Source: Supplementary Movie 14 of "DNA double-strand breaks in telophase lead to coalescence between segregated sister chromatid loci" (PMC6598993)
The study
The authors arrest budding yeast (Saccharomyces cerevisiae) in telophase with the temperature-sensitive cdc15-2 allele (37 °C), create random DNA double-strand breaks with the drug phleomycin (10 µg/mL), and examine how the cells, their chromosomes and their spindles respond.

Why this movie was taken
It is one of four movies (11-14) of microtubules in cells after 1 h in phleomycin. Green is GFP-Tub1, which labels microtubules; the paper calls the microtubule centres spindle pole bodies (SPBs), the yeast equivalent of centrosomes. The white cell outline is probably from bright field (not stated). Single panel: a mother cell and its bud, joined at the bud neck, with part of a neighbouring cell at the edge. Wide-field fluorescence, single focal plane, stated as 2 min at 2 s per frame; the file has more frames (141, some repeated) than this implies, so the time per file frame is unsure. The strain is probably FM2381. No clock or scale bar is visible.

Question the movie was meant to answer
How are the microtubules arranged in a telophase-arrested cell after phleomycin, and do they and their centres change shape or position over two minutes?

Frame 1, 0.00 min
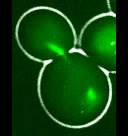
In telophase, a budding yeast cell has normally pulled its two chromosome sets apart on a long spindle running through the bud neck, with one spindle pole body (SPB) in the mother and one in the bud. The SPBs, embedded in the nuclear envelope, nucleate spindle microtubules inside the nucleus and astral microtubules in the cytoplasm that position the poles. Cdc15 is a mitotic exit network kinase. Without it, mitotic Cdk activity stays too high for the cell to disassemble its spindle and divide, so cdc15-2 cells at 37 °C normally hold an elongated spindle. The experiment asks whether DNA breaks made by phleomycin alter that arrangement, and whether microtubules and poles move over two minutes.

The cell is still arrested with mother (probably the larger body) and bud joined, but GFP-Tub1 shows no continuous spindle between them. Instead, the bud holds a short, thick microtubule bundle pointing at the neck, with a faint fibre reaching through it toward the mother, whose own microtubules form a compact focus on the far side, probably around its SPB. The spindle may have broken or disassembled, yet a thin midzone outside this single focal plane would look the same. Unpolymerised tubulin probably gives the diffuse cytoplasmic signal.

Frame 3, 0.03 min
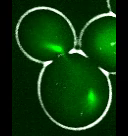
The microtubule array in the bud is mobile within seconds. Its thick GFP-Tub1 bundle has swung to a shallower angle across the bud, and its bright end has pulled back slightly from the neck. Astral microtubules probably drive this by pushing or pulling on the cortex, with dynein a likely motor, although passive nuclear movement could also turn the bundle. A stiff spindle spanning the neck should resist such pivoting, so the swing modestly favours a loose or disrupted connection. The faint fibre toward the mother persists, however, so the two halves may still be linked.

The mother's focus stays on the far side from the neck and now looks more elongated, with a diffuse tail pointing away from the neck. The tail may be astral microtubules coming into the focal plane, so it need not mean new growth. The focus has hardly moved relative to the cell outline, so this pole appears steadier than the bud's array.

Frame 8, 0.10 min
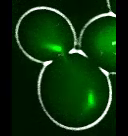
The mother's microtubule array is now the more active of the two, so the earlier contrast between a steady mother pole and a mobile bud array does not hold. Its GFP-Tub1 focus briefly tilts, then becomes a narrower, straighter rod, with its brightest part slightly farther from the neck. The diffuse tail at its far end swings toward the middle of the mother. Astral microtubules sweeping along the cortex around an SPB would probably do this, and cortical pulling could also shift the pole. Rotation of the array through the single focal plane could also narrow the rod, so the new shape does not show that microtubules grew or shortened.

The bud's bundle barely moves, keeping its shallow angle and its bright end near the neck, so its earlier swing has not continued. The faint fibre still enters the mother but cannot be traced to her focus. A thin or out-of-focus spindle link therefore remains possible, and the case for a broken spindle is no stronger.

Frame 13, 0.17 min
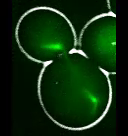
The mother's microtubule array opens from a single rod into a bent, two-armed figure, as expected if an SPB sits at the bend with nuclear spindle microtubules on one side and cytoplasmic astral microtubules on the other. The change is abrupt, within one step between distinct images. GFP-Tub1 then stays brightest at the bend, with one arm aimed toward the neck and a fainter, curved arm running away from it. Such speed favours the array swinging or tilting through the focal plane over extensive new polymerisation.

The neck-directed arm roughly lines up with the faint fibre from the bud, which can now be followed a little farther into the mother. A gap remains, but this weakens my earlier case for a broken spindle: a thin link is now more plausible.

The bud's bundle turns slightly more and looks longer and thinner, its bright end still near the neck. If that end is the bud's SPB, the bundle trailing into the bud would be astral, and the faint fibre the spindle.

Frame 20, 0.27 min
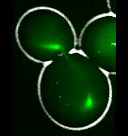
The mother's microtubule array pivots and folds up again, so the two-armed shape was a passing orientation, not a stable arrangement. The GFP-Tub1 arms first blur. The rod then swings away from the neck axis in one abrupt step and in the next ends as a compact wedge, while its bright focus shifts inward from the side cortex. Cytoplasmic astral microtubules losing or changing their hold on the cortex could release the pole this way, with dynein pulling a possible contributor. The focus brightens as the arms vanish, which suits a bundle tilting toward the viewing axis, although arm shortening could add to it.

The mother's remaining arm no longer lines up with the faint fibre from the bud, which weakens the case for a straight spindle link that I drew from their alignment. The fibre still crosses the neck and fades inside the mother, so it may be bent, out of focus or unattached to her pole. The bud's bundle only wobbles slightly, so the mother's pole moves largely independently of it.

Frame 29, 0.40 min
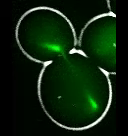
The mother's microtubule array swings back toward the neck axis, so its misalignment was as transient as the earlier two-armed shape. Its GFP-Tub1 focus first rounds up and jumps toward the side cortex, then slips away from the neck and holds roughly steady. Meanwhile a neck-directed arm reappears and narrows into a rod. Astral microtubules pulling the pole toward the cortex, probably through dynein, could do this. The rounded stage followed by an extended rod suits a bundle tilting out of and back into the focal plane, although some regrowth is possible.

The rod now points roughly at the faint fibre from the bud, which is slightly clearer in the neck and just inside the mother. This restores some support for a thin or bent spindle link, but the gap between them remains dark, so continuity is unproven.

The bud's bundle stays nearly still, then tilts late toward the neck as the mother's rod sharpens. One shared step is too little to show mechanical coupling.

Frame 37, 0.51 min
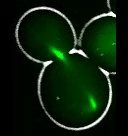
The bud's microtubule array now travels, turning toward the neck axis and pushing its leading end through the neck into the mother. Its GFP-Tub1 bundle does this in two quick steps and then slows, leaving roughly a fifth of its signal on the mother's side. The trailing end follows the bright end, so the whole array moves rather than simply growing forward. If the bright end is the bud's SPB, that pole has just crossed the neck, driven by astral microtubules pushing on the bud cortex or pulling from the neck or mother side. Tension in a link to the mother is another option, since the bundle comes into line with the faint fibre.

The mother's rod only steepens slightly and its focus stays almost in place, so the bright ends approach each other. A rigid, straight spindle would resist that, so the approach favours a broken, bent or slack connection, though tilting out of the focal plane could contribute. The fibre fades to a short stub ahead of the bundle, which may mean shortening or loss of focus. The bud's pole is therefore not anchored deep in the bud.

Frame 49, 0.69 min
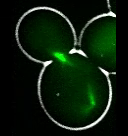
The bud's microtubule array passes farther through the neck, more slowly than before, so that about half of its GFP-Tub1 bundle now lies in the mother. If its bright end is the SPB, the bud's pole is now on the wrong side of the neck, which an elongated telophase spindle would normally prevent by holding the poles apart. The bundle ends shorter, thicker and at a shallower angle as its trailing end draws in, through tilting or astral shortening. The fibre ahead of it reaches slightly farther into the mother, so its earlier fading was probably loss of focus, at least in part.

The mother's array opens again into the two-armed figure seen earlier, so her pole seems to revisit this arrangement, which fits an SPB at the bend. GFP-Tub1 first extends as a longer, thinner arm toward the neck; a diffuse second arm, probably astral, then emerges on the other side. The focus dims as the arms lengthen, so the array tilting into the focal plane explains this at least as well as growth.

Fibre and arm are no longer collinear, but would meet if both continued as a bowed path. This favours a bent, slack link over a straight spindle, although the dark gap still allows a break.

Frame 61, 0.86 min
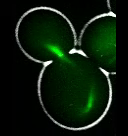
The bud's pole goes farthest into the mother and is then pulled back, so its passage through the neck was an excursion. About three quarters of the GFP-Tub1 bundle first lies on the mother's side. It then slides back at a steady pace over the next few images, becoming thinner, until almost all of it is in the bud with its bright end at the neck. The whole bundle shifts, so force on the array, probably from astral microtubules pulling toward the bud cortex through dynein, explains this better than polymerisation. Elastic recoil or passive nuclear movement could contribute. In unperturbed yeast, a pole crossing the neck also advances in rapid phases that are sometimes followed by retraction (PMC3983083).

As the bundle withdraws, the fibre's far end stays at about the same place in the mother. The exposed fibre is first bent against the bundle, then lines up with it. A slack, flexible link drawn straighter would behave this way, although growth or refocusing could mimic it.

The mother's pole moves inward from the side cortex, and her neck-directed arm swings outward, keeping its curved astral-like tail. Fibre and arm could still meet along a bowed path, but the gap stays dark, so continuity remains unproven.

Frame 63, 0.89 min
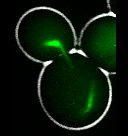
The bud's pole jumps back from the neck in one abrupt step, continuing the earlier retreat and turning its microtubule array. The thick GFP-Tub1 bundle swings crosswise in the bud, while the thin fibre stays threaded through the neck, leaving a sharp kink at the bundle's bright end. That corner strengthens the case for an SPB there, organising two sets of microtubules. Cortical pulling on the array, probably by dynein, fits such a fast shift, though nuclear rotation could contribute.

The fibre is now straight and its exposed part longer, while its far end stays near the same place in the mother. A slack link pulled taut would do this, but so would growth or better focus. I previously favoured the fibre as spindle and the bundle as astral; the reverse, a bright half-spindle with a thin astral microtubule crossing the neck, remains possible.

The mother's focus holds still as her arm reaches slightly toward the neck. Fibre and arm now need an S-shaped path to meet, so the simple bowed link is weaker.

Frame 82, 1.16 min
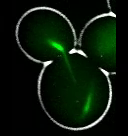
The bud's pole swings back toward the neck, so its retreat was again temporary. Its GFP-Tub1 bundle stays crosswise at first while the thin fibre alone changes angle. The bundle then blurs, tilts and moves neckward in one quick step. The kink at its bright end persists, as expected of an SPB organising both sets.

The fibre lengthens as its pole approaches, and its visible end goes deeper into the mother. That end is therefore not fixed in place, as my slack-link argument assumed. The fibre's sweeping favours an astral microtubule growing or pushed through the neck, with the bright bundle then a half-spindle. Better focus could add apparent length, however, and the fibre now points roughly at the mother's bright focus, so a faint spindle link remains possible.

The mother's rod shortens and shifts toward the side cortex, then jumps inward, regaining a diffuse, probably astral tail. This jump nearly coincides with the bud's, hinting at coupling, although chance or a focus change could also explain it.

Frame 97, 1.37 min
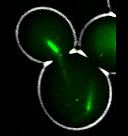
The thin fibre pivots at the bud's bright bundle end, behaving like an astral microtubule sweeping from an SPB through the mother's cytoplasm. It first swings toward the mother's rod, then flips by roughly 35 degrees to the opposite side in one abrupt, blurred step before drifting partway back over the next few. Its visible length changes little, so swinging rather than growth or shrinkage dominates. Astral microtubules in unperturbed yeast also pivot about their SPB, mainly through Kar9 and its myosin and less through dynein, but typically by only about 10 degrees in two seconds (PMC3983083). A jump this large therefore suggests a tip suddenly losing a cortical contact or being pulled sideways, or one microtubule leaving focus as another enters it.

The mother's GFP-Tub1 focus hardly responds to the flip, which weakens the spindle link I kept open from the fibre's brief aim at her pole and the near-simultaneous jumps. An intact spindle between two nearly steady poles should not flip like this, although a slack, out-of-focus link cannot be excluded. The bud's bundle, now probably a half-spindle, only turns gradually toward the neck axis.

At the mother's pole, a faint curved arm, probably astral, becomes clearer beyond the focus, restoring the bent figure around her presumed SPB; refocusing could suffice.

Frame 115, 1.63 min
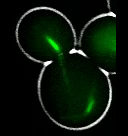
The mother's pole settles a little deeper toward the far end of the cell, and her array turns around it. Her neck-directed arm broadens, then shortens to a compact rod leaning toward the side cortex, while the faint curved arm beyond her focus fades and returns as a longer arc running along the far cortex. An astral microtubule sliding along that cortex, probably drawn by dynein, would pull the pole this way, although bending into the focal plane could explain the arc's extra length. The rod's shortening may likewise be tilt.

The bud's pole stays beside the neck while its GFP-Tub1 bundle swings toward the neck axis in one step, then swings back over the next few, ending slightly longer and thinner. The thin fibre barely follows: it keeps nearly the same course into the mother, with its visible end reaching briefly deeper. Bundle and fibre thus pivot separately at the bright end, supporting an SPB there with a half-spindle and an astral microtubule. The fibre still points away from the mother's pole, giving no new support for a spindle link.

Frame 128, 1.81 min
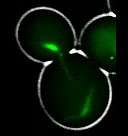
The mother's pole is drawn along the far cortex while her array unfolds around it. It first edges toward the side cortex as the GFP-Tub1 rod straightens, then moves inward toward her faint curved arm, with the largest step at the end. The arm's visible tip stays in place, so the arm shortens as the pole approaches. This fits an astral microtubule held at the cortex and shrinking better than the sliding I proposed earlier, because sliding should carry the tip ahead. The visible end could, however, be only where the arm leaves the focal plane, and in wild-type cells dynein moves spindles mainly by sliding (PMC6080947), so both remain possible. Her neck-directed arm lengthens greatly while the focus dims, so tilting into the focal plane probably contributes more than growth.

The bud's bundle swings back crosswise in uneven steps, pivoting at its bright end, which stays beside the neck. The thin fibre only sways and does not follow, reinforcing a bud SPB with a half-spindle and a separate astral microtubule. The mother's longer arm still points past the fibre, so a continuous spindle gains no support.

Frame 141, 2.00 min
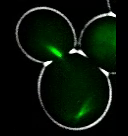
The bud's pole returns to the neck, and its thin fibre sweeps aside as it does, which suits an astral microtubule pulling on the pole from the mother's side. The GFP-Tub1 bundle first tilts and edges neckward while the fibre keeps its course. The bundle then turns toward the neck axis just as the fibre gives way to a very faint curve just inside the mother, bending toward the side next to the neighbouring cell. Dynein drawing the fibre along the mother's cortex could do this, as could pushing from within the bud. The bundle slides up to the neck, without crossing it this time, as the fibre fades to almost nothing. Defocus probably explains this better than shrinkage, which would rarely remove so much microtubule in seconds.

The mother's pole takes one more quick step along the far cortex toward the tip of her curved arm, which stays where it was as the arm shortens further, and the pole then holds there. Her long rod sharpens, then blurs and shortens, ending as a bright focus with a frayed, neck-directed arm, so its earlier lengthening was probably tilt. The frayed arm suggests several microtubules splaying from her SPB. Both arrays reorient without a visible connection, so a taut spindle remains unlikely.

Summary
In a telophase block, spindle microtubules should hold the two SPBs apart while astral microtubules pull or push the poles from the cytoplasm. In this cell the bud and mother each carry their own mobile GFP-Tub1 array, with no continuous spindle visible in focus.

The main event is an excursion of the bud's pole through the neck. The bundle's bright end, probably the SPB, passes the neck by 0.51; about half the bundle lies in the mother at 0.69 and three quarters at 0.74. It slides back by 0.86 and jumps into the bud at 0.89, then returns neckward at 1.16 and reaches the neck, without crossing, at 2.00. A thin fibre from that end crosses the neck. Because it pivots and flips apart from the bundle and mother's array (1.16-1.37), it behaves more like an astral microtubule than a taut spindle, as I first suspected.

The mother's array alternates between rod, wedge and bent two-armed figure (0.17, 0.69, 1.37), and its focus moves from near the side cortex to the far cortex by 2.00. Cortical pulling, probably by dynein, could drive both poles. Many apparent length changes are probably tilt.

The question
The movie answers this largely for this cell. It shows two separate-looking arrays, a thick bundle in the bud and a more changeable one in the mother, which change orientation and apparent shape throughout. Both presumed SPBs also move: compare the bud's at 0.40, 0.74, 0.89 and 2.00, and the mother's at 0.00, 0.69 and 2.00. The fibre's independent sweep at 1.26-1.37 argues against a taut spindle. The authors' caption likewise reads this cell as lacking apparent interpolar microtubules, with one SPB briefly crossing the neck. In their companion movies of other phleomycin-treated cells (11-13), a link across the neck does come into focus for at least part of the time, so such a link can be detected by this imaging.

A single focal plane cannot prove that the spindle is broken or separate growth from tilt, and the SPBs are inferred without a marker. The distinct images number about 59, which fits the stated 2 s spacing, but without a scale bar speeds cannot be given. Other work describes this treatment as turning the long telophase spindle into a dynamic, star-like array that depends on the checkpoint protein Rad9 (PMC8699587), but one treated cell without an untreated comparison cannot show that phleomycin caused what we see.

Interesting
First, the bud's pole may face the wrong way. Its presumed SPB lies at the neck with the bundle trailing into the bud (0.89, 1.37), whereas a normal telophase half-spindle points toward the neck. The bud's nucleus may have rotated, letting an astral microtubule reach the mother. The bundle carries at least five times the fibre's GFP-Tub1 signal, as a multi-microtubule half-spindle beside a thin astral fibre would. Confidence is moderate; the bundle could instead be astral microtubules gathered together. An SPB marker, a nuclear envelope marker and z-stacks would test this.

Second, the bud's pole crosses into the mother and is pulled back within about half a minute, suggesting competing pulls from the two cell bodies. If chromosomes follow the pole, such trips could bring separated sister sequences together, as proposed for repair by anaphase regression (PMC12604858). I am confident of the movement but not of its cause or use. Comparing dyn1Δ and kar9Δ cells, cutting the fibre by laser, or adding a chromosome marker would test it.

Third, the mother's pole approaches a curved arm whose visible tip stays in place from 1.63 to 2.00, suggesting cortical capture with shrinkage. Confidence is low to moderate, because the tip could simply be where the arm leaves focus. Fast three-dimensional imaging with a plus-end marker such as Bim1, plus labelled dynein, would distinguish this from sliding or tilt.

